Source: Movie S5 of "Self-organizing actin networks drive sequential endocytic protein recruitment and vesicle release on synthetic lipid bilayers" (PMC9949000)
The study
The authors coat microbeads with a synthetic lipid bilayer, attach purified budding yeast WASP (Las17, an activator of actin assembly), add cytoplasmic extract of Saccharomyces cerevisiae, and film what endocytic proteins, actin and the membrane do. No living cells are filmed.

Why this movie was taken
It follows one WASP-coated bead, about 5 µm across, over time in 3D. Cyan is the lipid dye Atto647-DOPE in the bilayer; green is Bzz1-GFP, a WASP-binding endocytic protein; magenta is Sac6-RFP (fimbrin), which binds actin filaments and reports the actin network. Not every channel need be visible in every frame; the first and last frames show only cyan. Each view is a 3D rendering of a confocal substack. A white circle marks the membrane region being followed and a white line traces its path. The printed clock is min:sec after extract addition, from 80:0 to 98:22. Time points are stated as 57 s apart if this is Movie S5. Scale bars 5 µm.

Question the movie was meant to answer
Do the bilayer, Bzz1 and actin signals change at the marked region, and if so when, where and how in relation to one another?

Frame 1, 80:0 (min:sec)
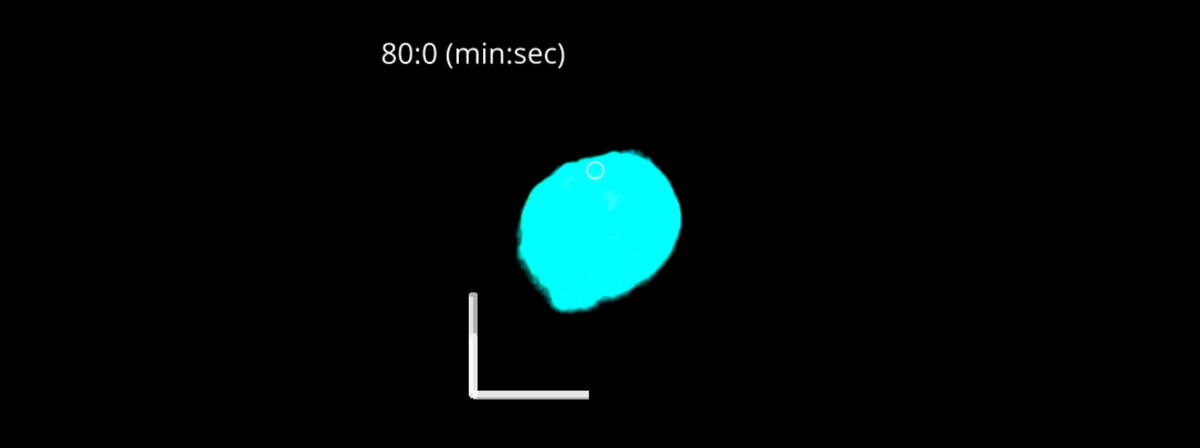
The system is a minimal stand-in for the yeast endocytic site: a bead wrapped in a lipid bilayer and coated with Las17, which recruits proteins from the extract around it. In living yeast, Las17 activates the Arp2/3 complex to build branched actin that Sac6 crosslinks, and this network supplies the force that pulls the plasma membrane inward against turgor. Bzz1 joins that site through its SH3 domains, which act on the Las17 complex (PMC10011730), while its F-BAR domain binds and can help curve membrane. Here turgor, cargo and the cell's patterning are absent, so the experiment asks whether these proteins and actin can reshape a membrane by themselves, and in what order they act.

At 80 min the bilayer covers the bead in a continuous layer, and the marked region carries no distinct bud, tubule or gap in the lipid signal. The outline is somewhat uneven, with a blunt corner away from the marked region, which could be excess membrane, an attached aggregate or rendering of the substack. The lipid rendering is saturated, so small folds or local enrichment would be hidden. Bzz1 shows along one flank of the rim, little of it at the marked region, and a faint pale patch on the near face is weak Sac6 over lipid. Las17 has therefore probably already assembled some actin, though too little to show elsewhere on the coat.

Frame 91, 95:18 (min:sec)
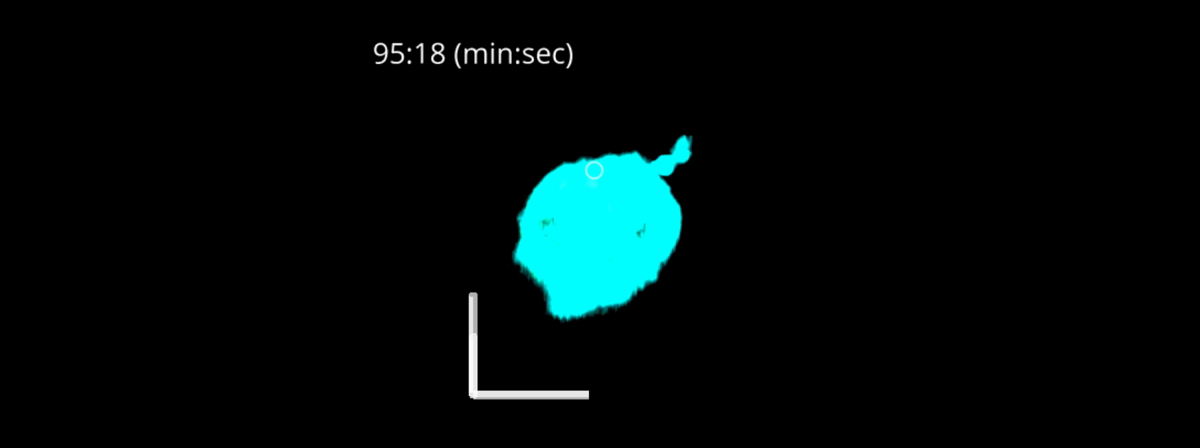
Bzz1 leaves the visible coat before actin builds up, and the bilayer becomes rougher without budding at the marked region. Bzz1 lines one flank of the coat and the hollow beside its blunt corner, strongest from about 81 to 86 min, then declines to roughly a tenth of that by 95:18. It is scarce at the marked region throughout. The weak Sac6 patch on the near face fades over the same period. Bzz1 and actin may be leaving these places, though bleaching could dim both.

The lipid coat becomes more angular and its hollow deepens. Small lipid-poor patches open, one from about 86 min with Bzz1 showing inside it, and a second from about 93 min. Bzz1 there may be unmasked rather than newly recruited. Uneven binding or tension from proteins on the coat could thin the lipid, but nothing in the movie reports that force.

A beaded lipid strand about 2 µm long touches the bead's shoulder at 95:18 only. It is absent half a minute before, so it is probably a drifting lipid fragment rather than membrane drawn from the bilayer.

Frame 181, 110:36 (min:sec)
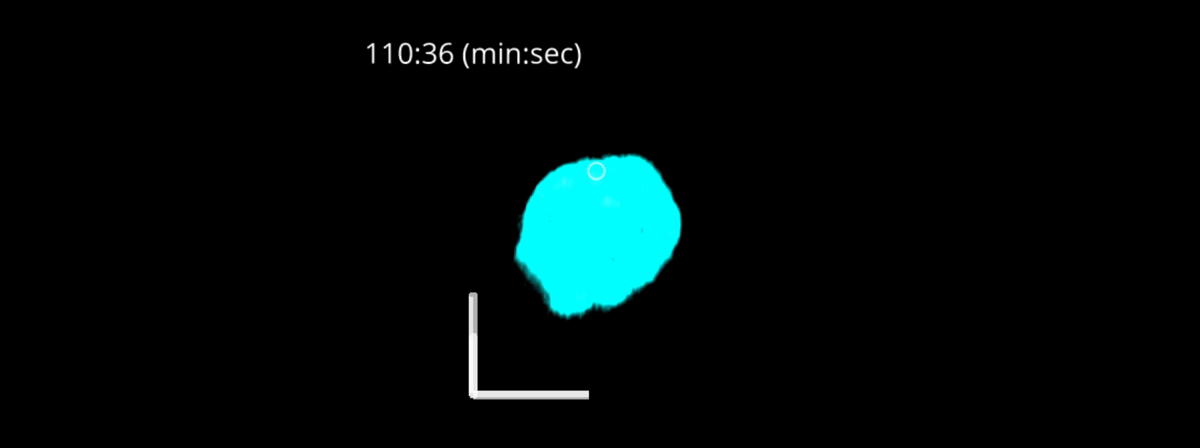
The system goes quiet: Bzz1 fades below detection on the coat and the bilayer smooths, while the marked region stays in place without a resolved bud or tubule. The Bzz1 remaining along the flank at 95 min is almost gone by about 103 min and does not return. Thinning lipid later re-exposes a similar rim without any Bzz1, so masking by lipid is unlikely to be the whole cause; dissociation or bleaching could be.

The beaded strand seen at 95:18 is gone by 95:49. Another lump of lipid sits on the rim near the marked region at 96:50 and is gone half a minute later, and a detached fragment passes at 100:55. These brief visits fit drifting lipid debris, not protrusion and retraction of the coat.

The lipid-poor patches change more slowly. One closes by about 98 min and partly reopens from 101 to 105 min; the other fluctuates, largest near 100 min, and is mostly filled by 110:36. Recovery argues against simple bleaching. Lipids in a fluid bilayer usually mix within seconds, so gaps lasting minutes were probably pinned by protein or defects, or were slight dips near the display threshold.

Sac6 begins to return faintly to the near-face patch from about 109:35.

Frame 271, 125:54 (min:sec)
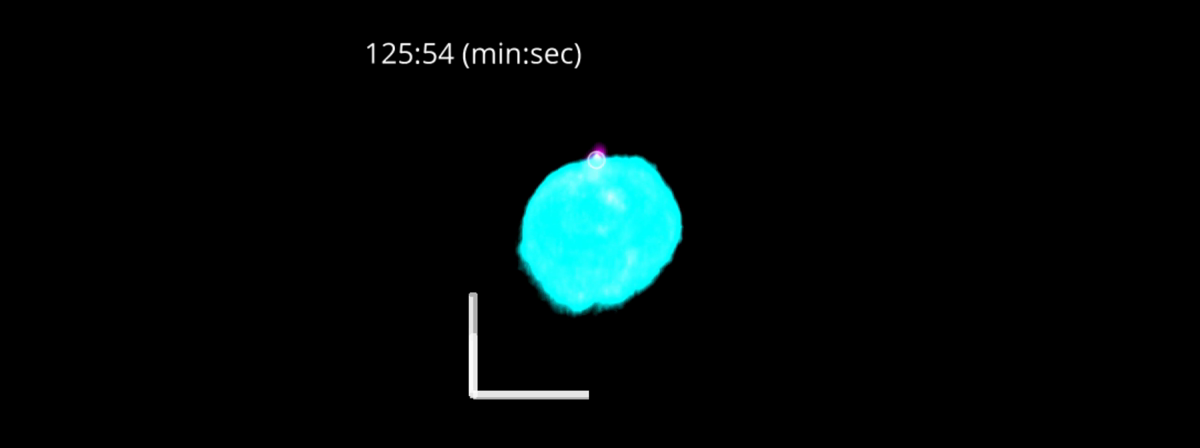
Actin now builds over the coat and, above all, at the marked region, which then begins to move outward. Sac6 rises across the bead from about 112 min, and the near-face patch becomes a clear focus by about 115 min. Inside the marked circle Sac6 is weak until about 114 min, rises slowly, then roughly triples between 118 and 121 min while the membrane region is still stationary. Steady outward movement starts at about 122 min, so local actin accumulation precedes it by several minutes.

Sac6 first shows beyond the bilayer at 123:21 and by 125:54 reaches about 0.6 µm out, with the tracked spot displaced by about 0.45 µm. Growth in one place over about ten minutes favours local assembly over an aggregate landing. Probably Las17 and Arp2/3 branch new filaments at the membrane, pushing older network outward while existing branches seed more, so a small initial difference becomes a focus.

A small bright bulge fills the dip in the outline beneath the Sac6 by 125:54. It could be lipid starting to follow the actin, but no neck or separate bud is resolved. Bzz1 is not detected in the Sac6 outside the bilayer, where lipid cannot hide it.

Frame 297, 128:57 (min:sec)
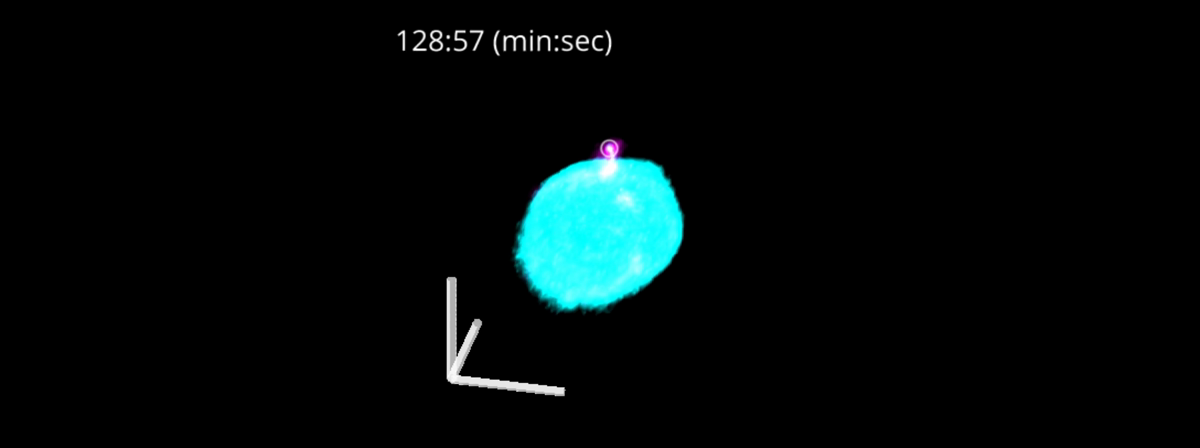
The actin network at the marked region grows outward and a compact bright body travels out within it, which probably is membrane. The tracked spot moves another half micron between 125:54 and 128:57, about half of that in the last minute, and ends about 1 µm from where it started. At 126:25 the body is still a bulge on the coat. By 128:27 it is a rounded spot about 0.4 µm across just outside the bilayer, joined to it by a narrowed, dimmer waist. No tracking line is drawn in those frames, so body and waist are not the line. Only at 128:57 does a thin drawn track appear beside it.

The bead's exterior stands in for cytoplasm, so pulling membrane outward here matches invagination into a cell. Las17-driven assembly probably pushes older crosslinked actin away from the bilayer, while proteins linking membrane to actin pass that force to the lipid; in yeast, Sla2 and Ent1 do this (PMC8129110).

One side of the body shows lipid signal where Sac6 is not saturated. Elsewhere Sac6 saturates, so a share of Bzz1 inside cannot be excluded, and blur could fill the waist, so attachment is uncertain. Sac6 also strengthens over the whole coat.

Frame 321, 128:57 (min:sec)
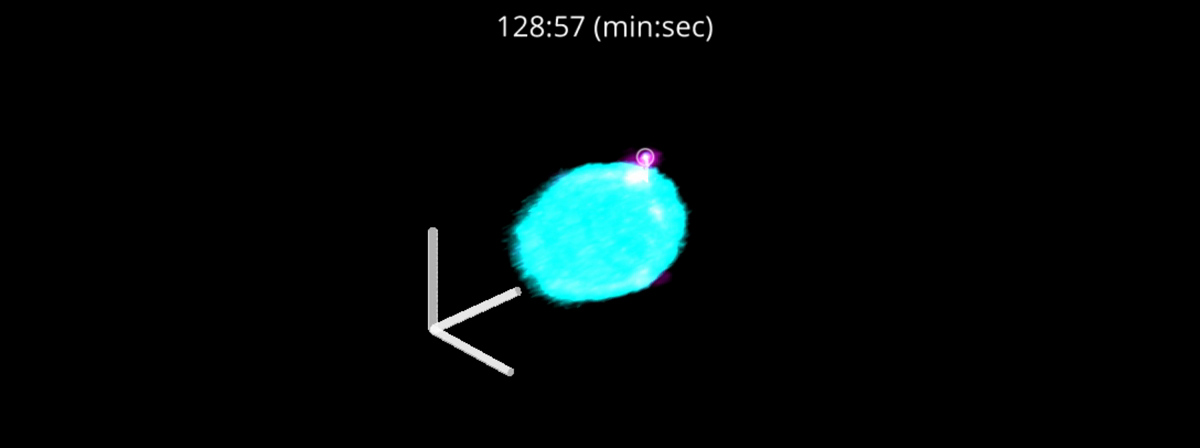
The system does not advance here: the clock stays at 128:57 and the bead is only turned, so this is a second view of the same actin and membrane arrangement. Sac6 forms a low cap nearly 2 µm wide, flanking the tracked spot on both sides, so the actin network is broader than the narrow feature within it. Such a cap could spread pulling force over a patch of membrane, as actin is thought to do around yeast endocytic invaginations.

A separate Sac6 patch comes into profile just outside the bilayer, beside one of the pale areas on the far flank. This supports reading pale areas as actin over lipid, and suggests assembly at several sites.

The thin straight line below the spot is the drawn tracking line, which turns with the bead, so it does not show a membrane tether. The compact bright body inside the Sac6 is separate from that line and stays visible, which fits lipid carried within the actin; whether it is still joined to the coat cannot be read from this view.

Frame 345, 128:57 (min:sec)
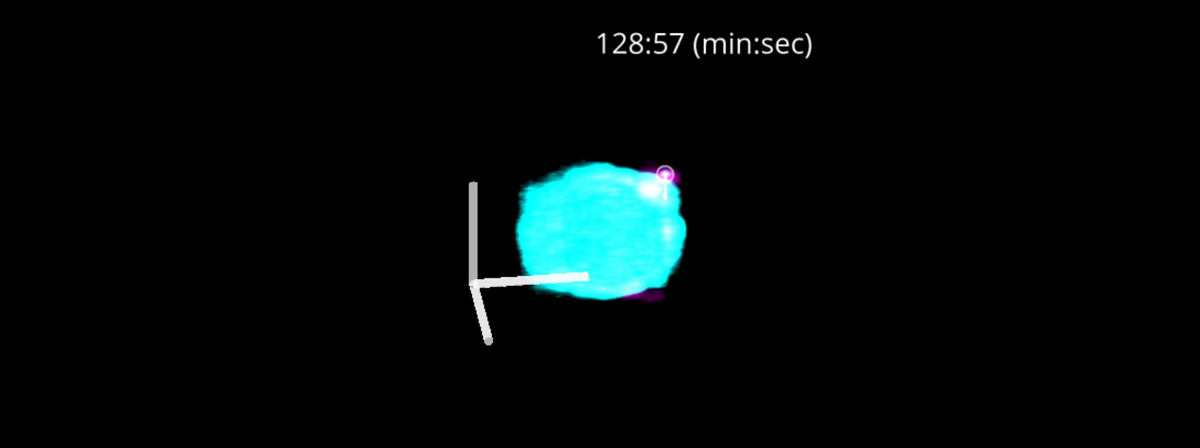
The system is held at the same moment, 128:57, and only the viewing angle turns, so no actin assembly or membrane movement can be read from this interval. What it adds is the arrangement of the actin. The brightest overlap of Sac6 and lipid at the bead surface now separates from the tracking line and lies roughly half a micron to one side of the tracked spot. This strengthens the earlier correction: the line is not a membrane stalk, and the dense actin is not simply a column beneath the tip. Probably the network is a lopsided cap, with the tracked spot carried in its outer part.

The second Sac6 patch, on the far flank, widens in profile to over a micron along the bilayer, so it is a flattened network rather than a point. It has no obvious bright tip, so actin accumulation probably need not displace membrane visibly. Lipid continuity with the tracked spot and Bzz1 timing remain unresolved.

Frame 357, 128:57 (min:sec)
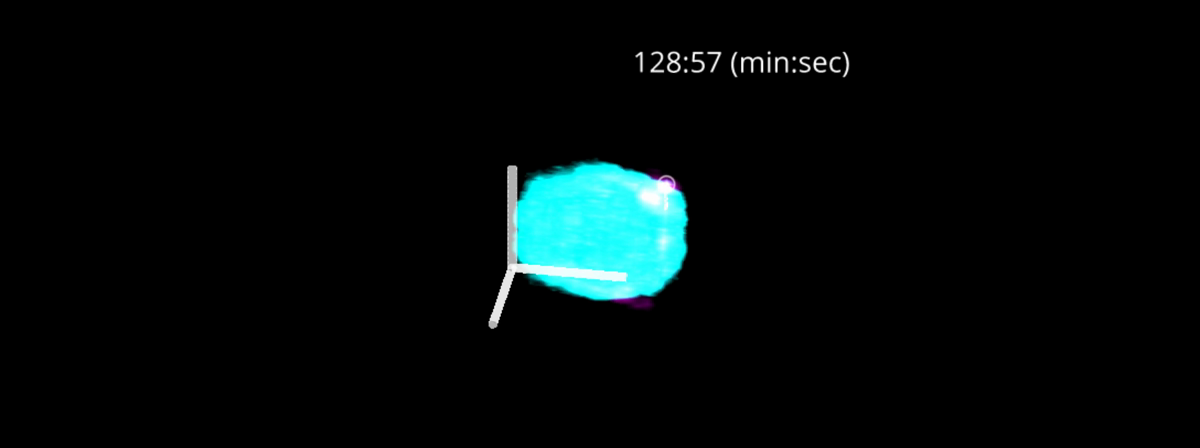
Nothing new happens in the system: it is still the same instant, 128:57, viewed from another angle, so actin and membrane have not advanced. As the view turns, the tracked spot sinks toward the bilayer's outline and less of the surrounding Sac6 shows beyond it. This is foreshortening, not retraction or actin disassembly. The apparent half-micron offset therefore depends on the viewing angle, and overlap with the bead in this view cannot show whether the lipid is continuous with the tip.

The dense Sac6–lipid overlap keeps its separation from the tracked spot, about 0.7–0.8 µm in projection, which suggests two parts of one network or two neighbouring foci. A weaker pale spot further along the same flank also persists, as does the flattened Sac6 patch on the far flank. Actin has probably assembled at several places on the Las17-coated bilayer. Bzz1 at this site remains unresolved.

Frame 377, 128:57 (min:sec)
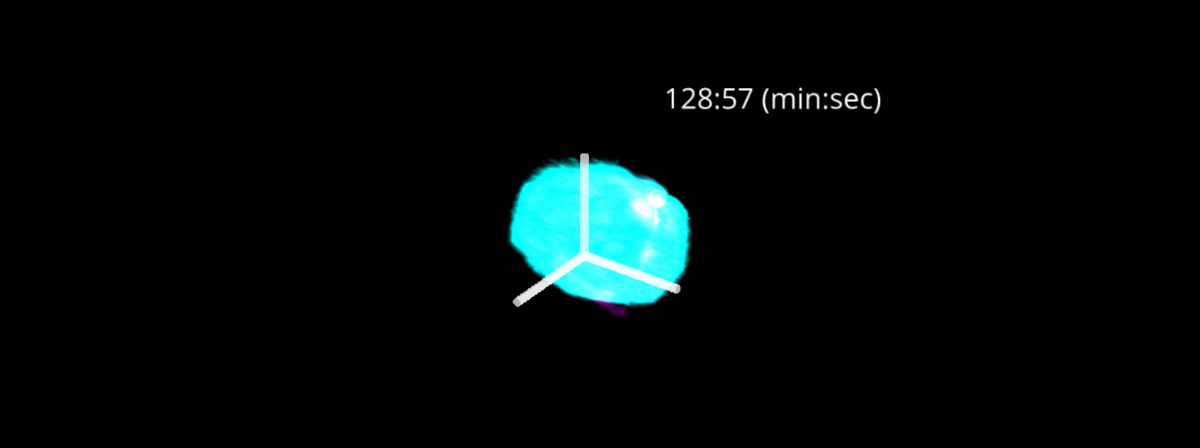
The system is still paused at 128:57 and only the viewpoint turns, so neither the actin network nor the bilayer advances. The tracked spot now lies in front of the bead, and the Sac6 that flanked it outside the bilayer is almost hidden. This is occlusion, not actin disassembly. Its bright centre is weaker evidence for lipid in the tip from this angle, because Sac6 here overlaps the bead's own lipid along the line of sight.

The dense Sac6–lipid focus and the tracked spot look closer, roughly 0.6–0.7 µm apart, but remain distinct. Projection can only shorten a true distance, so the earlier 0.8 µm is nearer a minimum. They are probably two dense parts of one network or neighbouring assembly sites. The weaker flank focus and the far-side Sac6 patch also persist through rotation, supporting actin at several sites. Membrane continuity and Bzz1 at this site remain unresolved.

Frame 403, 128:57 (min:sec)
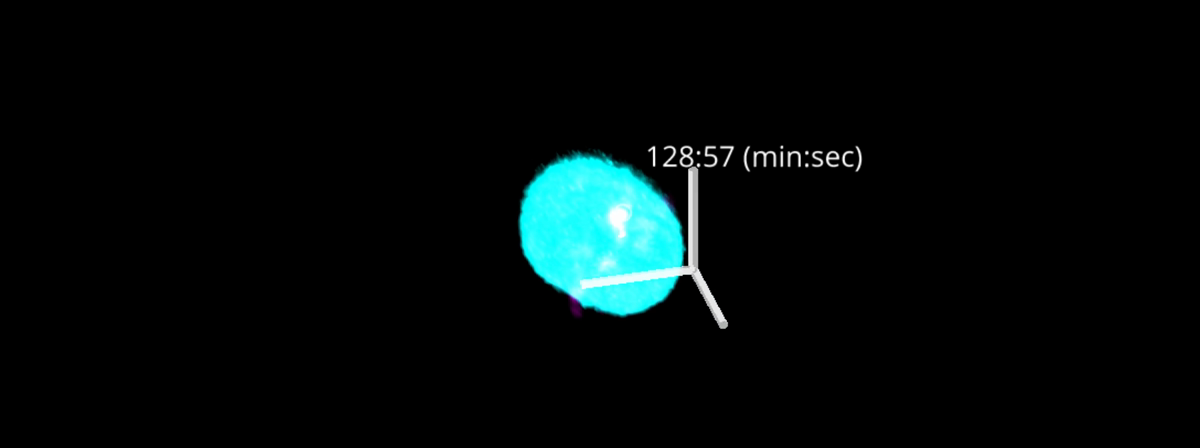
The system is still held at 128:57, so actin and membrane do not advance; only the viewpoint turns. This near face-on view does change how I read the actin at the marked site. The dense Sac6–lipid focus and the tracked spot, about 0.8 µm apart in profile, now nearly coincide, within roughly 0.3 µm. Most of their separation is therefore in depth, along a direction pointing roughly outward from the bead.

My suggestion of neighbouring foci or a lopsided cap now looks too strong: the dense actin probably lies at the base, with the tracked spot almost directly above it. That is the geometry expected if Las17-driven assembly at the bilayer pushes older network, and perhaps attached lipid, outward. Alignment alone does not prove a continuous membrane tube, because the bead's own lipid lies behind both.

The weaker flank focus and far-side Sac6 patch persist as separate sites. Bzz1 at this site remains unresolved.

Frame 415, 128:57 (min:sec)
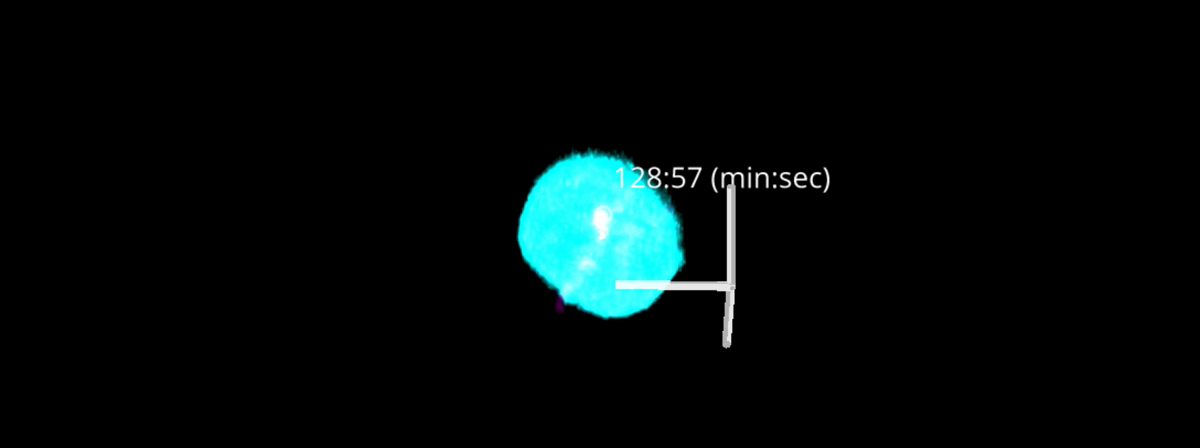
The system is still held at 128:57, and turning the view adds no actin assembly or membrane movement. The tracked spot and the dense Sac6–lipid focus remain nearly superimposed, with a short bright tail, so this angle still fits an actin network stacked outward from the bilayer. It cannot show whether lipid runs through that network, because the bead's own bilayer lies behind it.

The weaker flank focus now lines up with a faint pale band reaching the Sac6 patch at the nearest rim. These may be parts of one patchy actin network, so my reading of the flank sites as fully separate is too firm, although projection could create the alignment. The Sac6 trace on the opposite rim fades behind the bead through occlusion, not disassembly.

The bilayer's outline looks rounder from here, so its elongation in the preceding views reflects viewing angle and the limited substack, rather than actin squeezing the coat. Bzz1 timing remains unresolved.

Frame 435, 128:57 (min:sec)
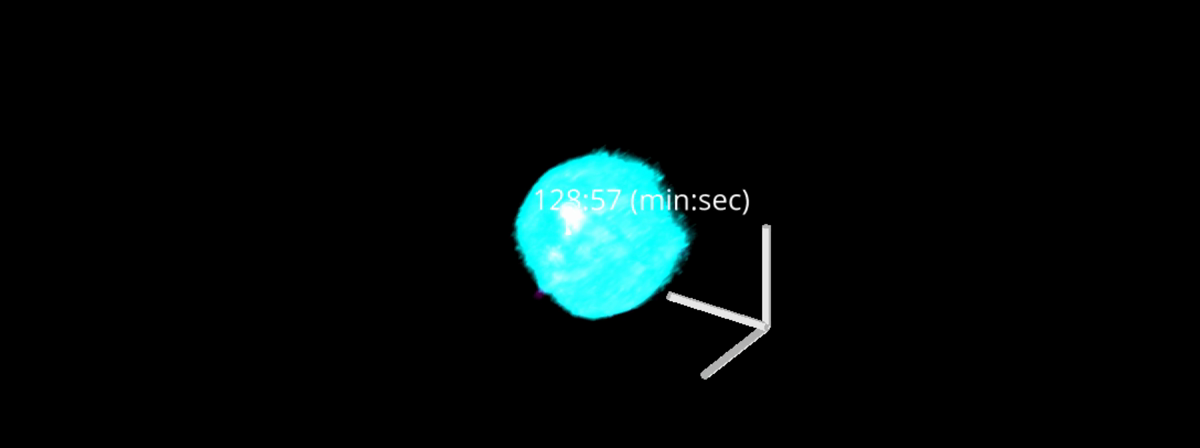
The system is still held at 128:57, so this turn shows no new actin assembly or membrane movement. The tracked spot and the dense Sac6–lipid focus merge into one broader bright area, partly behind the printed clock. This remains compatible with actin stacked over its site of assembly, but gives no cleaner view of lipid inside it. The short tail narrows to a thin line, so it is the drawn track rather than membrane.

The flank focus and the pale band below it no longer form one straight line toward the rim Sac6, so their earlier alignment was at least partly projection. They are probably neighbouring patches of a discontinuous actin network, although a thin connection could be missed.

Fine parallel streaks and a ragged far edge suggest blur along the optical axis, making the roughly 0.8 µm outward separation less certain. Bzz1 at this site remains unresolved.

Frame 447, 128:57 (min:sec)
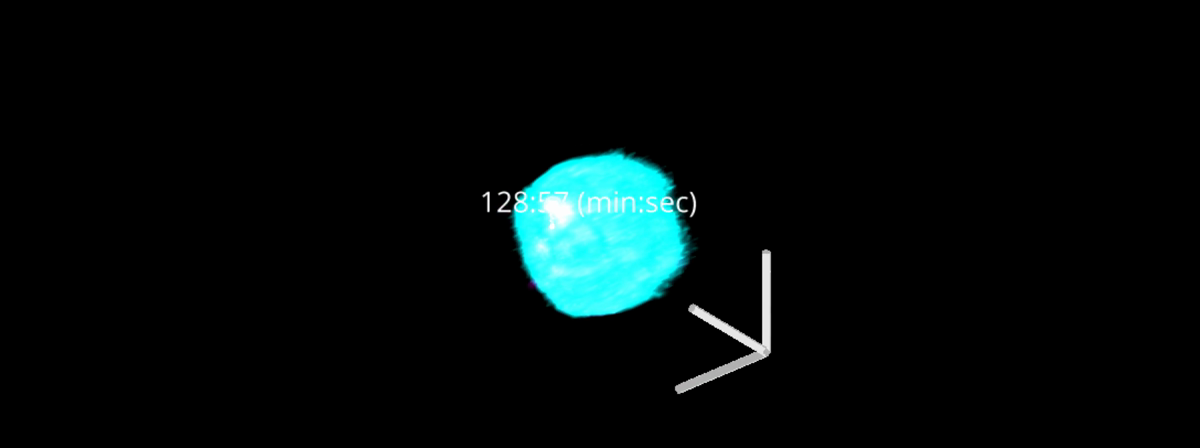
The system is still held at 128:57, so this further turn shows no new actin assembly or membrane movement. The dense Sac6–lipid focus and the flank focus shift together toward the nearer rim, staying about 1.7 µm apart. This is how actin patches fixed to the same near face of the bilayer should move, so they are probably two real assembly sites rather than a chance overlap through the bead. The Sac6 at the rim shrinks to a trace as the bilayer hides it, not because actin disassembles.

The fainter pale areas across the rest of the bead are less secure, because many follow the fine streaks of axial blur; the case for several sites rests mainly on the compact foci and on the Sac6 seen outside the bilayer. The tracked spot stays merged with the main focus, partly behind the clock, so membrane continuity and Bzz1 at this site remain unresolved.

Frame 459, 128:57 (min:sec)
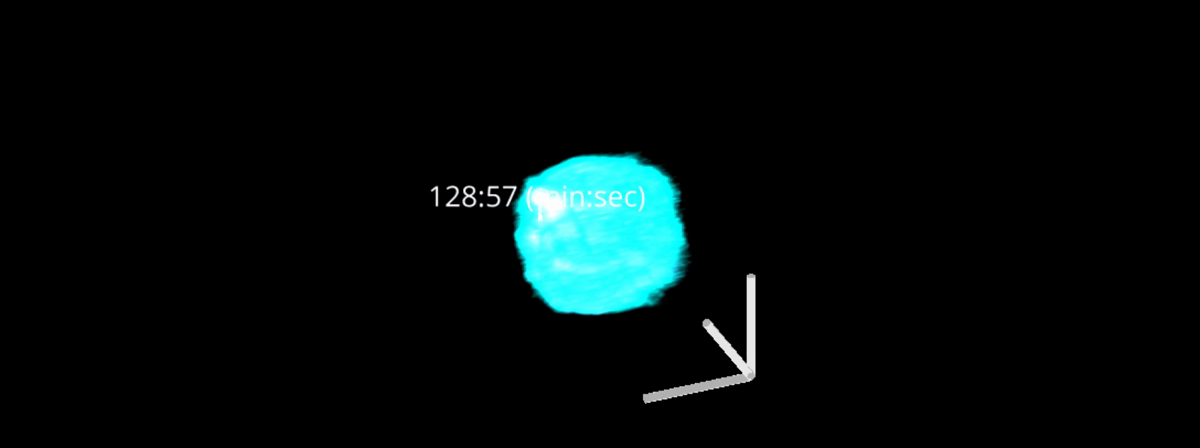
The system is still held at 128:57, so the turn shows no new actin assembly or membrane movement, but it adds some depth information about the marked site. As the dense Sac6–lipid focus swings toward the nearer rim, the tracked spot and its thin tail shift slightly further and begin to emerge from its rim-facing side, roughly half a micron away in projection. A structure standing farther out from the bead should move ahead of its base in this way, so the parallax modestly supports actin pushed outward above its assembly site. The tail is the drawn track, and the clock overlaps the focus, so this does not show continuous lipid.

The flank focus moves with the main one, still about 1.6 µm away, which again fits a second actin site on the same face of the bilayer. The last Sac6 trace at the rim disappears behind the bead, not through disassembly. Bzz1 at this site remains unresolved.

